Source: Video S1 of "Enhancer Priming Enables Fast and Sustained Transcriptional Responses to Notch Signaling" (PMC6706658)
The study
The authors use the MS2-MCP system to film nascent transcription in living Drosophila embryos and ask how enhancers read Notch activity in single nuclei.

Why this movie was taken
It is part of the basic description of one Notch-responsive enhancer, m5/m8 from the E(spl)-Complex, driving an MS2-lacZ reporter through the even-skipped promoter (peve), with no ectopic Notch. MCP-GFP binds the MS2 loops in new RNA, so a bright nuclear spot marks active transcription and its brightness reflects the number of nascent transcripts. His2Av-RFP marks nuclei. Left panel: MCP-GFP alone (gray). Right panel: MCP-GFP (green) with His2Av-RFP (blue). Maximum projection of 19 planes 1 µm apart, 0.36 µm/pixel, 10 s per frame. Ventral view, anterior left. The nuclear cycle is printed top right (nc11 at first, nc14 at last); the clock runs from -0:35:10 to 1:25:20, with zero apparently the start of nc14. A thin strip above each panel is unexplained, perhaps a side view.

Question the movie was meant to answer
When, in which nuclei and for how long is the reporter transcribed?

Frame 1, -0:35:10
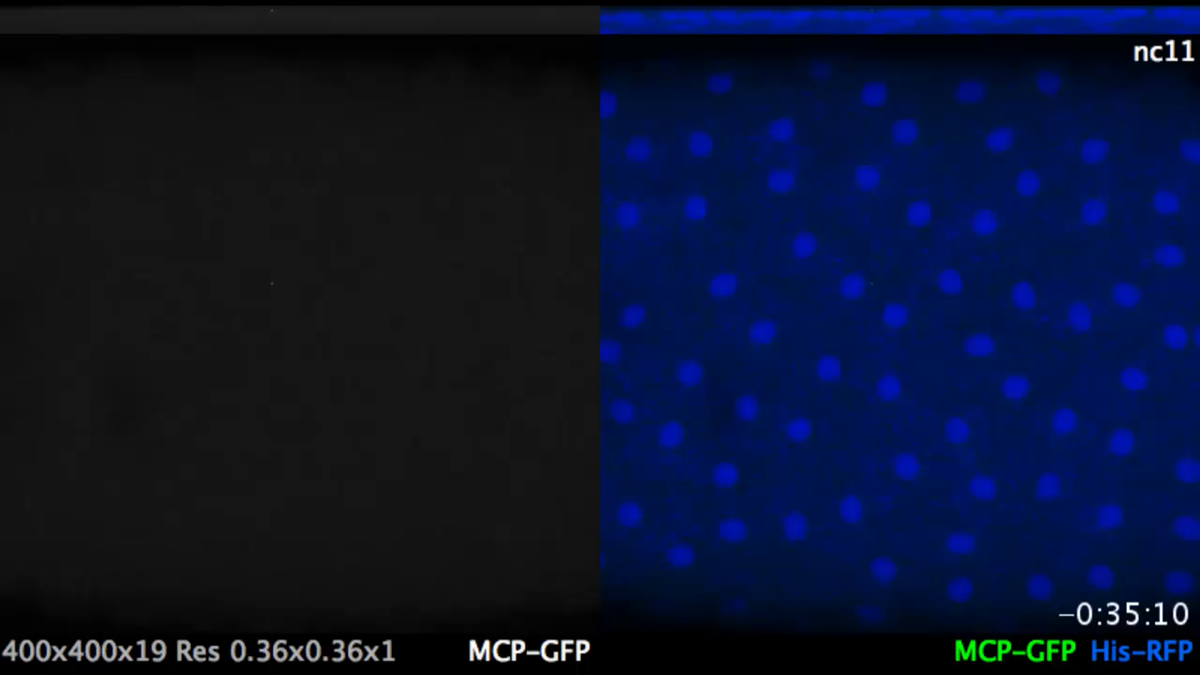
The embryo is a syncytial blastoderm in nc11: the nuclei share one cytoplasm below the surface, with no complete membranes between them, and divide in near synchrony. The sparse, small, round His2Av-RFP-marked nuclei fit this stage. Their compactness and lack of mitotic figures suggest early interphase just after a division, though one frame cannot settle it.

From other work, two more rapid cycles should follow, then a long nc14 in which membranes enclose each nucleus and the zygotic genome is broadly activated. On the ventral side, a Dorsal gradient sets up the mesoderm, with Twist as a co-activator, and a single row of mesectoderm cells forms along each mesoderm border. There, Delta activates Notch in the neighbouring cell; cleaved NICD enters the nucleus and, with Su(H) and Mastermind, switches on target enhancers. The experiment asks when m5/m8 turns that input into transcription, in which nuclei, and whether it does so steadily or in bursts.

At present the reporter is silent at this sensitivity: MCP-GFP is dim and diffuse, with no spot in any nucleus. Probably the Notch signal is not yet available, but short interphases, which leave little time to build up nascent RNA, could also contribute.

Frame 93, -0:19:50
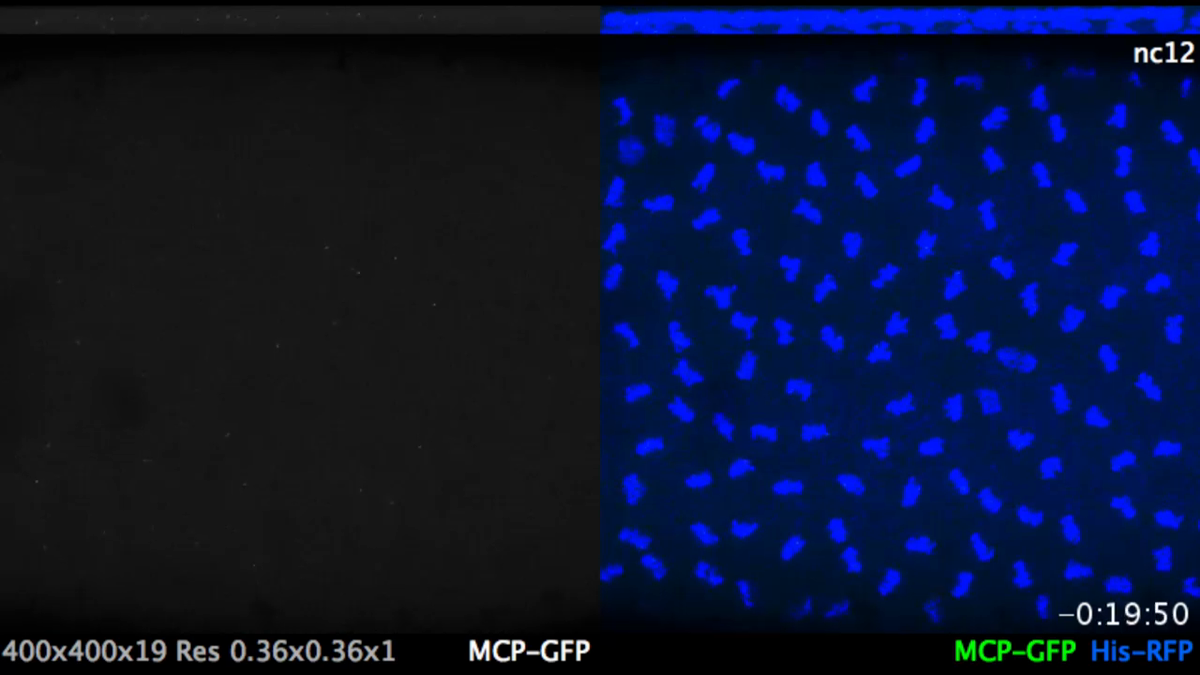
The embryo has completed the nc11 division and is now in the next mitosis, about 10 minutes later. The nuclei swelled through nc11 interphase, condensed from about -0:31:10 and separated from about -0:28:50, each step starting posteriorly, leaving compact daughters by -0:27:30. These re-expanded in nc12 and have condensed again into bar-like figures, probably metaphase plates. Their density has roughly doubled, with little sign of growth between divisions, as expected of rapid S–M cycles run on maternal supplies. One pair of daughters stayed joined as an elongated nucleus and is now an irregular figure, probably a failed chromosome separation.

m5/m8 already fires in both interphases: MCP-GFP spots reach about a quarter of nuclei in late nc11 and nearly half (about 60 spots) at -0:21:30 in nc12. Nearly all lie in or against nuclei, many persist for minutes, and most fade with condensation, so this is mostly nascent transcription cut off by mitosis. Active nuclei are scattered rather than in a row, but not evenly: one lateral margin is almost silent while over half the nuclei away from it fire. A broad ventral activator such as Dorsal or Twist would explain that better than uniform leakiness. In other work, Notch activity starts in the mesectoderm only in nc14 [PMC9183233]. A few dots that outlast mitosis are probably MCP-GFP aggregates.

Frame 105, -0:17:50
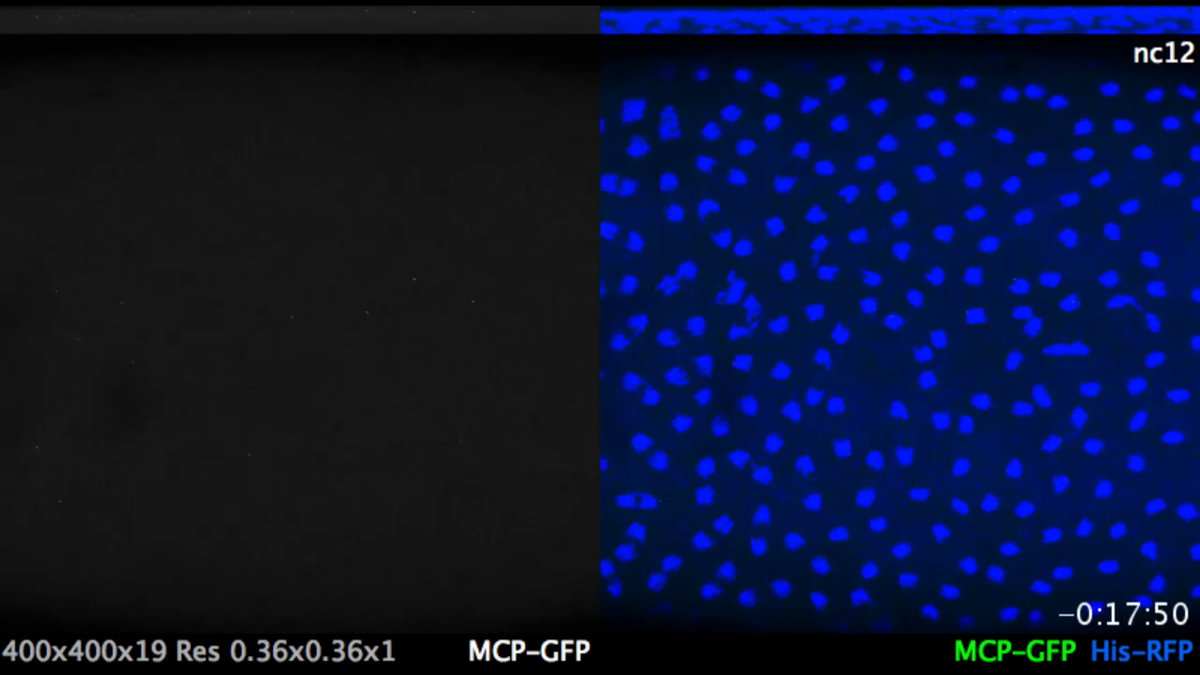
The embryo completes its nc12 mitosis, and anaphase sweeps across it as a wave from posterior to anterior. The bars hold for about 40 s, confirming that they were metaphase plates. Posterior chromosomes begin separating at about -0:18:50; by -0:18:30 many posterior pairs are apart while anterior plates are still intact, and now most anterior nuclei have split too. Crossing roughly 140 µm in about a minute is much faster than diffusion alone would allow. In other work, such waves follow Cdk1 activity coordinated through the shared cytoplasm, so this is probably the same process.

Most daughters are compact, as in telophase, and nuclear density has nearly doubled again. The abnormal figure remains a single stretched mass, and a nearby pair is joined by a chromatin thread, both probably segregation failures. Some anterior figures are irregular, either defective or simply late.

The reporter shows no organised activity. The few faint MCP-GFP dots, some beside chromosomes, are more likely aggregates or residual RNA than new transcription.

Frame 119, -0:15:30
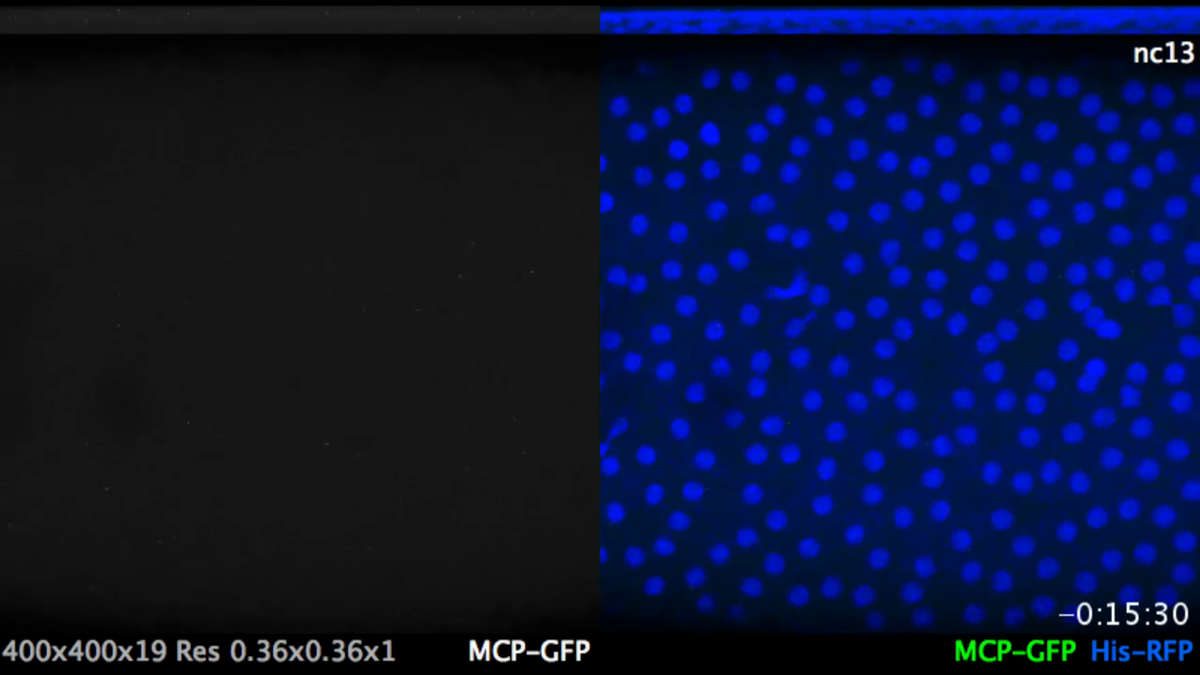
The embryo is leaving mitosis and entering nc13. Compact, angular chromatin masses round up and swell into smooth nuclei as their His2Av-RFP signal dims and spreads, as expected when chromatin decondenses and nuclear envelopes re-form and import protein. Posterior nuclei look rounder slightly earlier, so exit probably follows the anaphase wave.

The nuclei also move together: mid-field nuclei travel roughly 30 µm toward the posterior by about -0:16:50, and anterior ones nearly 20 µm, then they return by about a third of that distance. In other work, such collective displacements along the long axis follow the metaphase and anaphase wavefronts [PMC3813724]. Spindle elongation and the recovering actin cortex could drive them here, though yolk or cytoplasmic flow could contribute.

The unseparated chromosome mass rounds into a large, bright nucleus, probably with excess DNA. Other figures stay stretched or joined, so mitotic exit proceeds despite faulty segregation.

m5/m8 remains silent at this sensitivity, with only scattered faint MCP-GFP dots. With interphase just beginning, this says little yet about Notch input in nc13.

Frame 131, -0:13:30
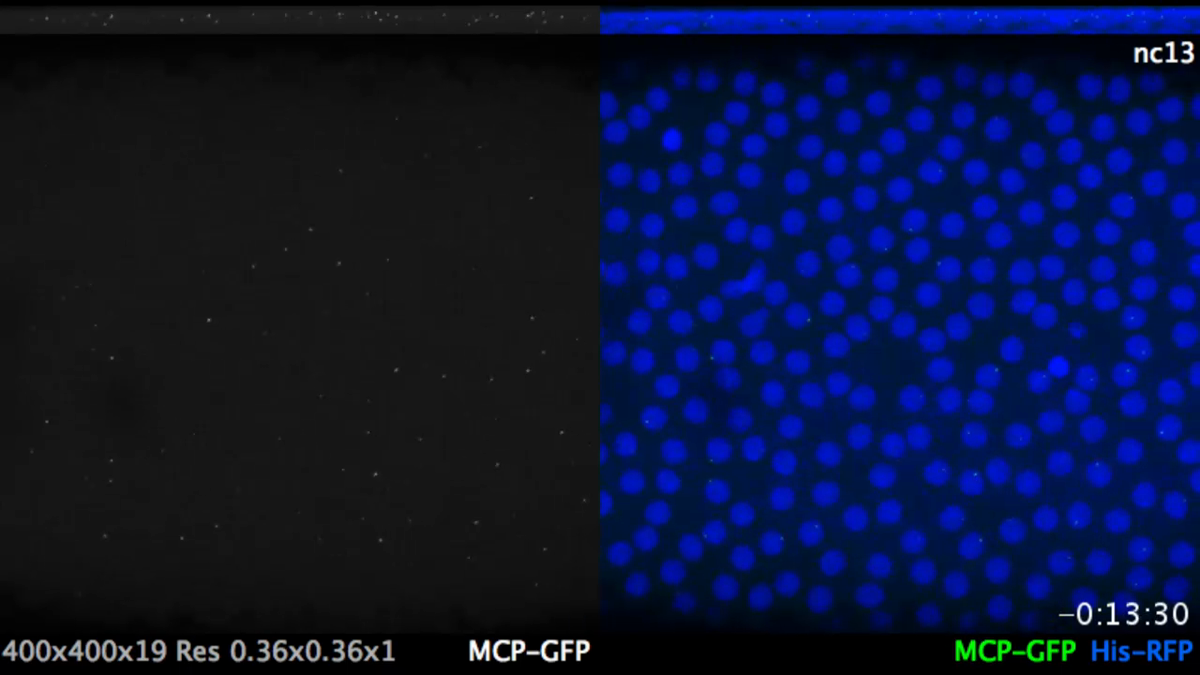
The nuclei settle into nc13 interphase and the reporter starts firing again, as it did in nc12. From about -0:14:30, roughly 3 to 4 minutes after anaphase, faint MCP-GFP spots appear, usually one per active nucleus, and by -0:13:30 about 50 nuclei, nearly a quarter, carry one. Most lie in or against His2Av-RFP-marked nuclei and persist through the following frames, which favours nascent transcription over aggregates. They increase in number as nuclei swell and chromatin decondenses, probably reflecting renewed polymerase access. Most nuclei stay silent and no row forms. Active ones are scattered and rarest along the same lateral margin that was almost silent in nc12, so firing again seems restricted to a broad ventral domain. Stochastic priming by activators such as Dorsal and Twist could explain this better than uniform promoter leakiness; narrow Notch patterning is not evident.

The nuclei also drift anteriorly, about 10 µm mid-field, and are nearly still by about -0:14:00. The yo-yo return thus recovers only about two-thirds of the posterior surge.

One compact, bright nucleus shrinks and dims after -0:14:10, probably sinking from the cortex. Such fallout removes defective nuclei in other syncytial embryos; another bright nucleus nearby remains.

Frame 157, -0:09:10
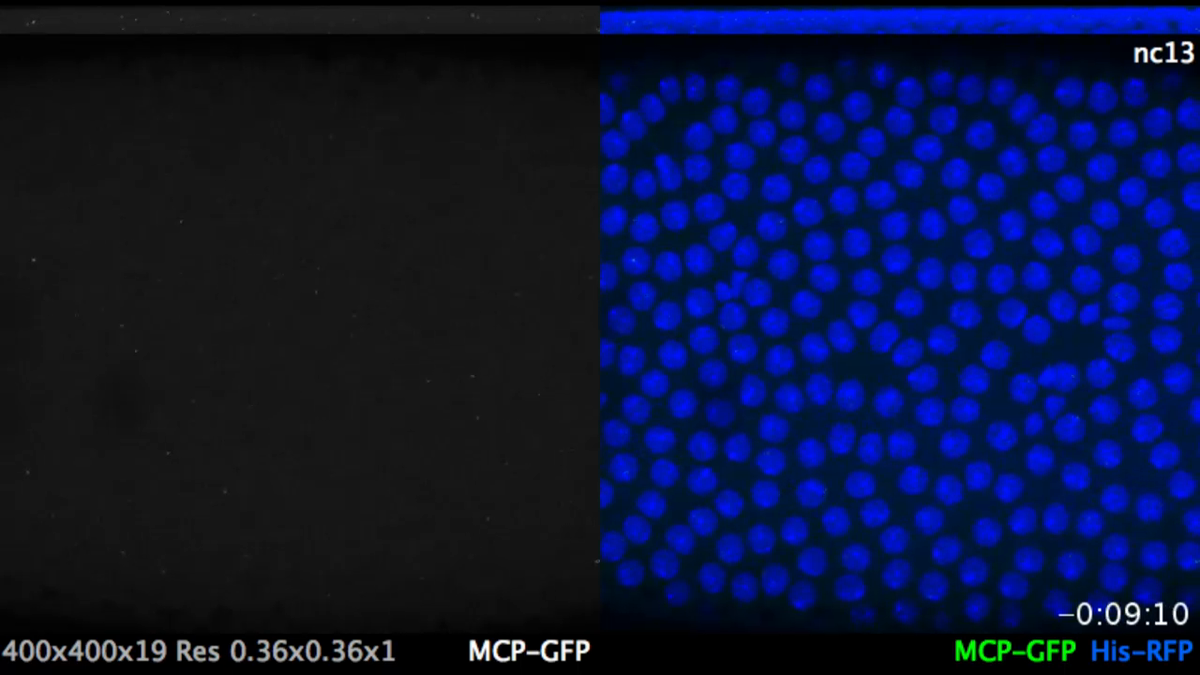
The embryo progresses through nc13 interphase, and the reporter's activity peaks and then largely shuts down before any visible mitosis. MCP-GFP spots increase until about -0:12:10, when roughly 75, or a third of nuclei, are active, fall by half by about -0:10:30, and number about 25 now. A traceable spot typically lasts only 3 to 4 minutes. Active nuclei remain rare along the lateral margin and never resolve into a row, which argues against sustained, patterned Notch input at this stage.

Meanwhile the nuclei enlarge, and their His2Av-RFP signal brightens and becomes uneven, with bright patches. Histone import and DNA replication probably contribute, as could heterochromatin compaction or early pre-mitotic condensation, but no metaphase figures have formed. In nc12 spots stayed numerous until condensation, so here initiation has probably ended earlier in most nuclei, with remaining polymerases running off. Chromatin becoming less permissive could be the reason; these spots cannot tell.

The small sinking nucleus fades from view by about -0:12:50, supporting fallout, although an elongated nucleus that then appears nearby could be its return. Other misshapen nuclei persist, tightly packed against their growing neighbours.

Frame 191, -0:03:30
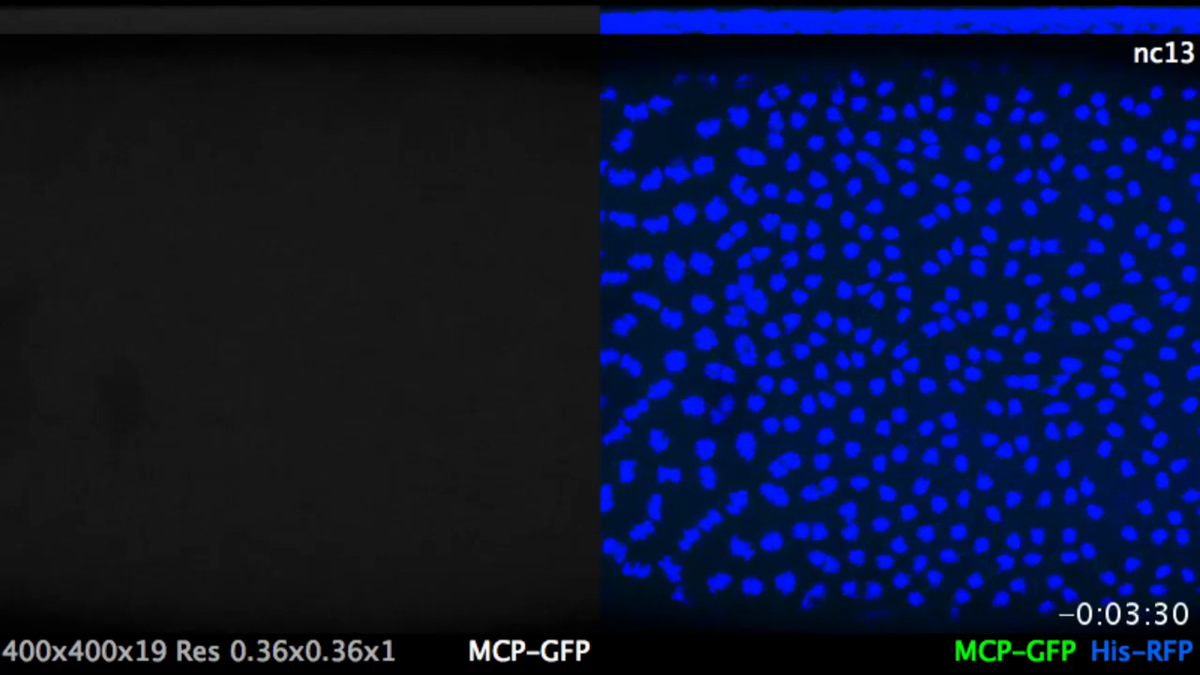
The embryo carries out its nc13 mitosis, the last syncytial division before nc14, again as a posterior-to-anterior wave. Entry is graded too: at -0:07:10 posterior chromosomes are already ragged and condensed while anterior nuclei are still round, and at -0:06:30 posterior plates coexist with roundish anterior nuclei. This makes early pre-mitotic condensation a likelier cause of the patchy chromatin noted at -0:09:10. By -0:05:10 nearly all figures look like metaphase plates. Posterior daughters have separated by -0:04:30, and now most of the field holds compact telophase chromatin while the anterior edge is still splitting. A Cdk1-coordinated wave probably sets this order.

The last MCP-GFP dots fade by about -0:05:10 and none is clear now, as expected if condensation blocks initiation and nascent RNA is lost. This near-complete loss argues against persistent aggregates causing most nc13 dots. Any Notch response must start afresh in nc14.

A few joined or stretched chromatin masses remain, probably further segregation failures.

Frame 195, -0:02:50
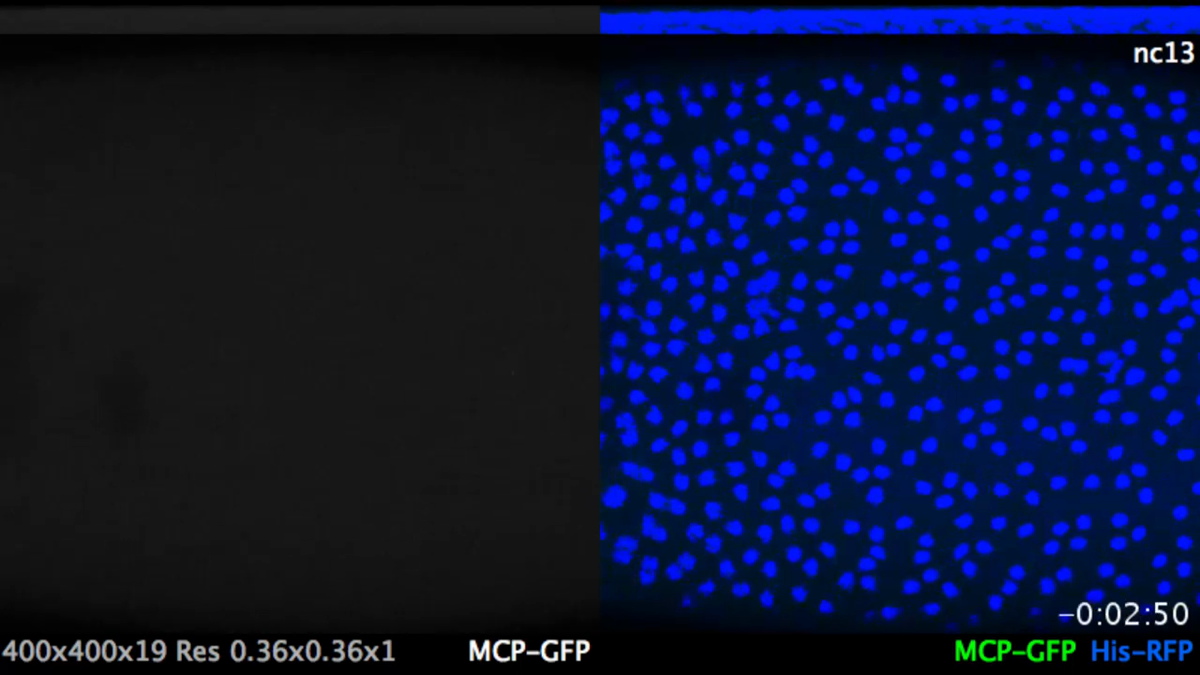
The embryo finishes its nc13 mitosis and begins exit, with the whole nuclear layer surging toward the posterior. The anterior figures, still splitting at -0:03:30, have resolved into separate compact daughters, so the anaphase wave has crossed the field. Posterior chromatin, which separated first, is becoming rounder and smoother, probably the start of envelope re-formation, although decondensation has barely begun.

Nuclei in the posterior half keep their neighbours while shifting together by roughly 11–15 µm in 40 s, the same direction as the surge after nc12 anaphase. This recurrence favours a mitosis-linked yo-yo over incidental drift. One possibility is that late-elongating anterior spindles push the layer toward the posterior region, where spindles are already disassembling; cortical or yolk flow could also contribute.

A cluster of joined, stretched chromatin still travels with its neighbours, so those segregation failures persist into exit. The reporter stays silent, with no clear MCP-GFP spot, as expected of chromatin still this compact.

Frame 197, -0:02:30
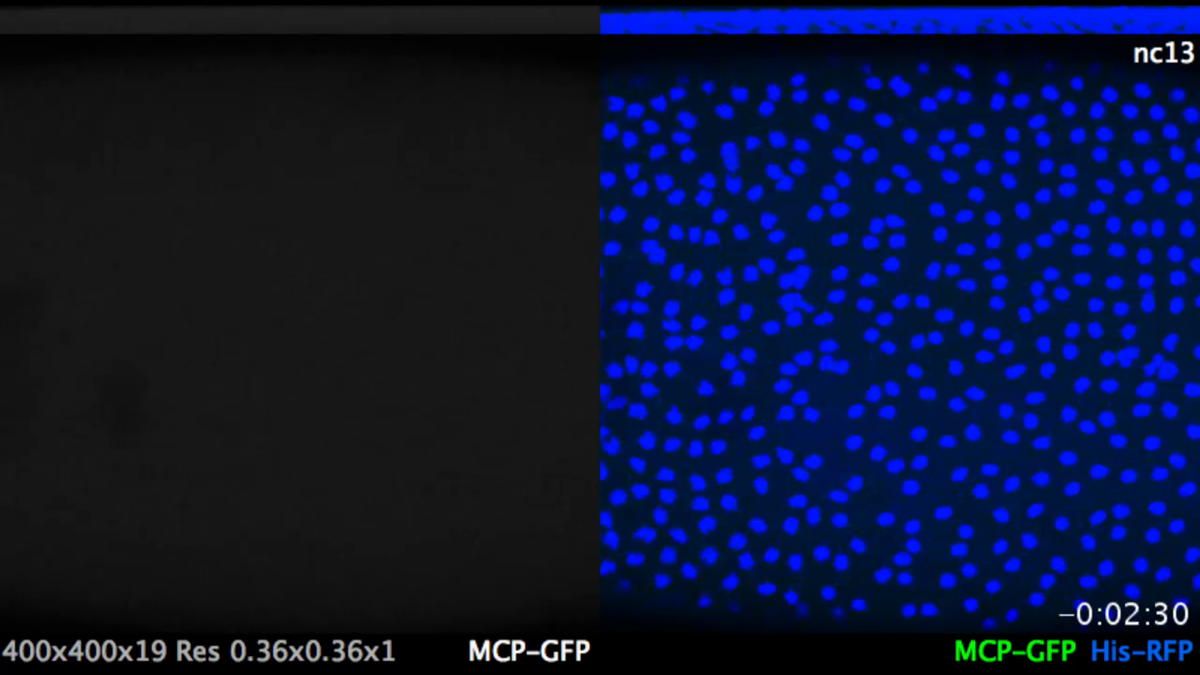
The embryo continues its exit from nc13 mitosis while the surge of the nuclear layer toward the posterior goes on, at least as fast as before. Nuclei in the middle and posterior travel roughly 10 µm in 20 s, nearly as a block, whereas recognisable anterior chromatin masses move only about 6–8 µm. The anterior layer is therefore stretching along the body axis as it moves, and its crowded daughters have spread out. This graded motion fits the idea that late-separating anterior spindles push the layer posteriorly. Cortical relaxation or cytoplasmic flow could produce a similar gradient, and neither spindles nor actin is labelled.

Anterior daughters lose some of their angular outlines, catching up with the smoother posterior nuclei, probably as envelopes re-form. They remain small and bright, so decondensation has hardly begun.

The joined chromatin masses persist and are carried along with their neighbours. m5/m8 remains silent, with no MCP-GFP spot, which at this stage says nothing about Notch.

